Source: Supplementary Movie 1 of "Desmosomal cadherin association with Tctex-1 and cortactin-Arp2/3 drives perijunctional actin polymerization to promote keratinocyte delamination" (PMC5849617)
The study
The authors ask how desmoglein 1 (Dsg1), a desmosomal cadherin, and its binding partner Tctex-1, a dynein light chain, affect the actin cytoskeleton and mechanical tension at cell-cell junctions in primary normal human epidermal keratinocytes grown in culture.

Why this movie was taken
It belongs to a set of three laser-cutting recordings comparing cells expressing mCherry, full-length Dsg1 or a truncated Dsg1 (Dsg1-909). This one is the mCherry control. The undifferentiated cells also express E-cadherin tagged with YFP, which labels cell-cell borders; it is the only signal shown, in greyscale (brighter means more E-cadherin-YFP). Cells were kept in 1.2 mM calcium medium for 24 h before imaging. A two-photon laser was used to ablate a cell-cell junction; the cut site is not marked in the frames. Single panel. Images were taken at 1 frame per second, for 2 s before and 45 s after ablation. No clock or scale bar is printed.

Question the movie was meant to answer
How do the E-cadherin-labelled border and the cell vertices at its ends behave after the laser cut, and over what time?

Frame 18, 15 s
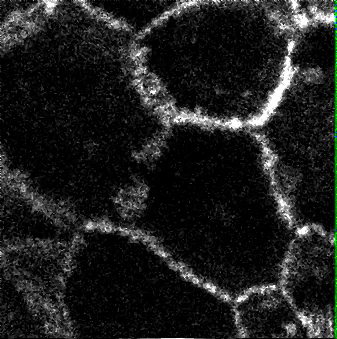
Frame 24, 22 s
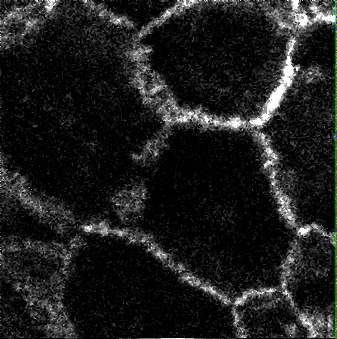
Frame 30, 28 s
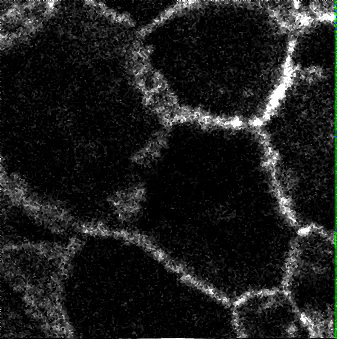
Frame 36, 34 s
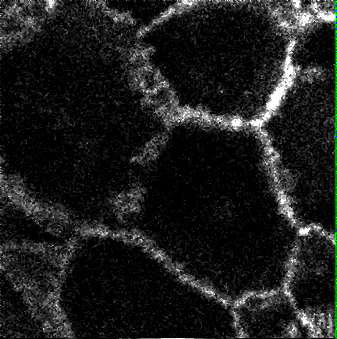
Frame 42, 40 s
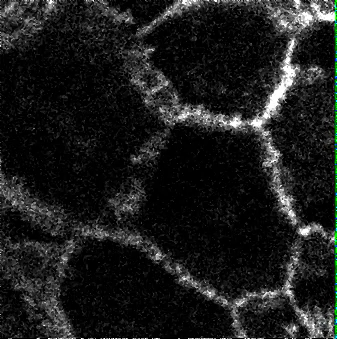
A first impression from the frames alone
The broadened contact resolves into a persistent ladder of E-cadherin strands around dark holes. Seen: by about 15 s the contact is two strands with cross-bridges around small dark ovals. At least one oval, about midway along the contact, can be followed from roughly 25 s to 45 s, so it is not single-frame noise. The notes call the band mottled and double-stranded but do not comment on the lasting bridges and holes. Inference: the two membranes may be separating between surviving adhesion points, or a tilted contact may be seen partly face-on. In that case the E-cadherin-poor holes could be gaps between folds, or desmosome-occupied patches. The last idea bears on a Dsg1 study but is a guess, because no desmosomal marker is shown.

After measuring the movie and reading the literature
A recoiling cell contact shows its patchy face
After a laser cut beside it, one contact between skin cells nearly doubled in apparent width and showed a lasting ladder of E-cadherin around two dark holes; a tilt or focus change is the likelier cause, but real opening of the contact cannot be excluded.

The test that would decide the cause, a z-stack with a membrane dye and an extracellular tracer, does not exist here. What follows is a confirmed pattern with an inferred cause.

Seen: in one contact of one cell, apparent width goes from 14 to 26.5 px after the neighbouring junction is cut, and two dark holes flank a bright bridge. Both holes keep nearly the same position from frames 26-32 to 40-47. None of 300 surrogates built from the contact's own noise reached a depth of 0.25, whereas the holes reach 0.25-0.53. The finer texture drifts (block correlation down to 0.51).

Is the ladder made by the cut? Not necessarily. In Movie 3 an uncut border already has a hole in both pre-cut frames (0.46 and 0.48; noise maximum 0.31), and its pattern can be followed to the end at almost constant width. That is one border in one of two other movies; Movie 2 shows only stripes by eye, and its hole is near noise. Emergence of holes after the cut was not established in either.

Why does it widen? Five of eleven measured borders widen at least 1.3-fold, and those that widen more lose more signal (Spearman -0.83, or -0.77 without this contact). In Movie 1 the contact keeps 49-67% of its signal while other borders of the same cell keep 78-96%, and the upper-left field dims and blurs. This fits an oblique, patchy contact tilting or leaving focus, which I put at 60%. Dim-pixel clipping could contribute, and the borders are hand-picked.

Against that reading: no hole is detected in this contact before the cut, the first hole's site is not a dip until after frame 16, and the profile along the contact no longer resembles frames 1-5. Only the bridge can be followed from frame 1. A compression-and-blur simulation matches the early image (0.83), so a hidden lattice is possible but unproven. Real opening into pockets therefore stays at about 28%. Desmosome-filled holes are unlikely and untested.

The source paper analyses only recoil. Fig. 6a shows part of this mottled contact without comment, and Supplementary Fig. 2 shows broad contacts with rows of desmosomal puncta in fixed cells. Other opened papers describe punctate keratinocyte junctions and pressure-driven microlumens, not this event. What is left as new is a single example. Its practical value is a caution: one-plane recoil movies may also contain tilt or focus change.

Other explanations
Real opening of the contact into pockets held by a surviving adhesion bridge, about 28%. For: the holes emerge after the cut in 1 of 1 contact; rims move from about -4/+6.5 to -8/+11 px; core falls from 187 to 36-41 grey levels; the bridge persists. Against: a third to a half of the signal is lost where a simple split should conserve it, and a ladder exists without a cut. Neither is decisive.
E-cadherin-poor holes occupied by desmosomes, about 7% (could coexist with tilt). For: Dsg1 and E-cadherin sit at different heights. Against: holes of about 1.5 um (scale by eye) exceed individual desmoplakin puncta in Supplementary Fig. 2, and the mCherry control has little Dsg1 (Fig. 6d), though other desmogleins are present. Not tested: no marker.
Noise, drift or display alone, under 5%: surrogates exclude noise; global drift is about 4 px and over by about frame 10. Saturation hides early contrast, but simulated clipping changed the ratio only from 0.83 to 0.84.

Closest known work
Nearest: PMC5849617 (source, opened). Same: this very contact is visible, uncommented, in Fig. 6a, and broad contacts with transverse rows of puncta appear in Supplementary Fig. 2. Different: fixed, desmosomal markers, perturbed cells, no link to a cut.
PMC5390311 (opened, passages): confluent HaCaT keratinocytes have punctate apical E-cadherin junctions with perpendicular actin cables, and apical gaps after alpha-catenin loss; no ablation in those passages.
PMC10656516 (opened, passages): microlumens opened by hydraulic pressure in adhered vesicles, likened to embryonic contacts; similar look, different cause and system.
PMC9577410 (opened, passages): lower tension reduces desmosome growth; no ladder in passages read.
PMC10465726 (opened, passages): model of junction shape; no ladder in passages read.
Left as new: the appearance of two lasting holes on a neighbouring contact after ablation, in one contact. Ten searches found no match, but they cover only titles and abstracts of open papers.

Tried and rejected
- Noise: rejected by residual surrogates. An earlier null with independent pixel noise gave zero false positives but was too lenient.
- Movie 2 pre-cut hole as support: withdrawn, near noise. The dark spot (0.19) in the cut border of Movie 1 in frames 1-2 is only suggestive: its surrogate used two frames and underestimates noise.
- Fixed-coordinate measures are invalid where borders move: Movie 1 hole ratios, and Movie 3 frames 1-2 against 40-47, r = -0.14 unregistered but 0.82 registered.
- "Half the signal lost": narrowed to a third to a half.
- Pre-existence of the whole lattice in this contact: not shown.
- Uniform bleaching: rejected, losses differ between borders.

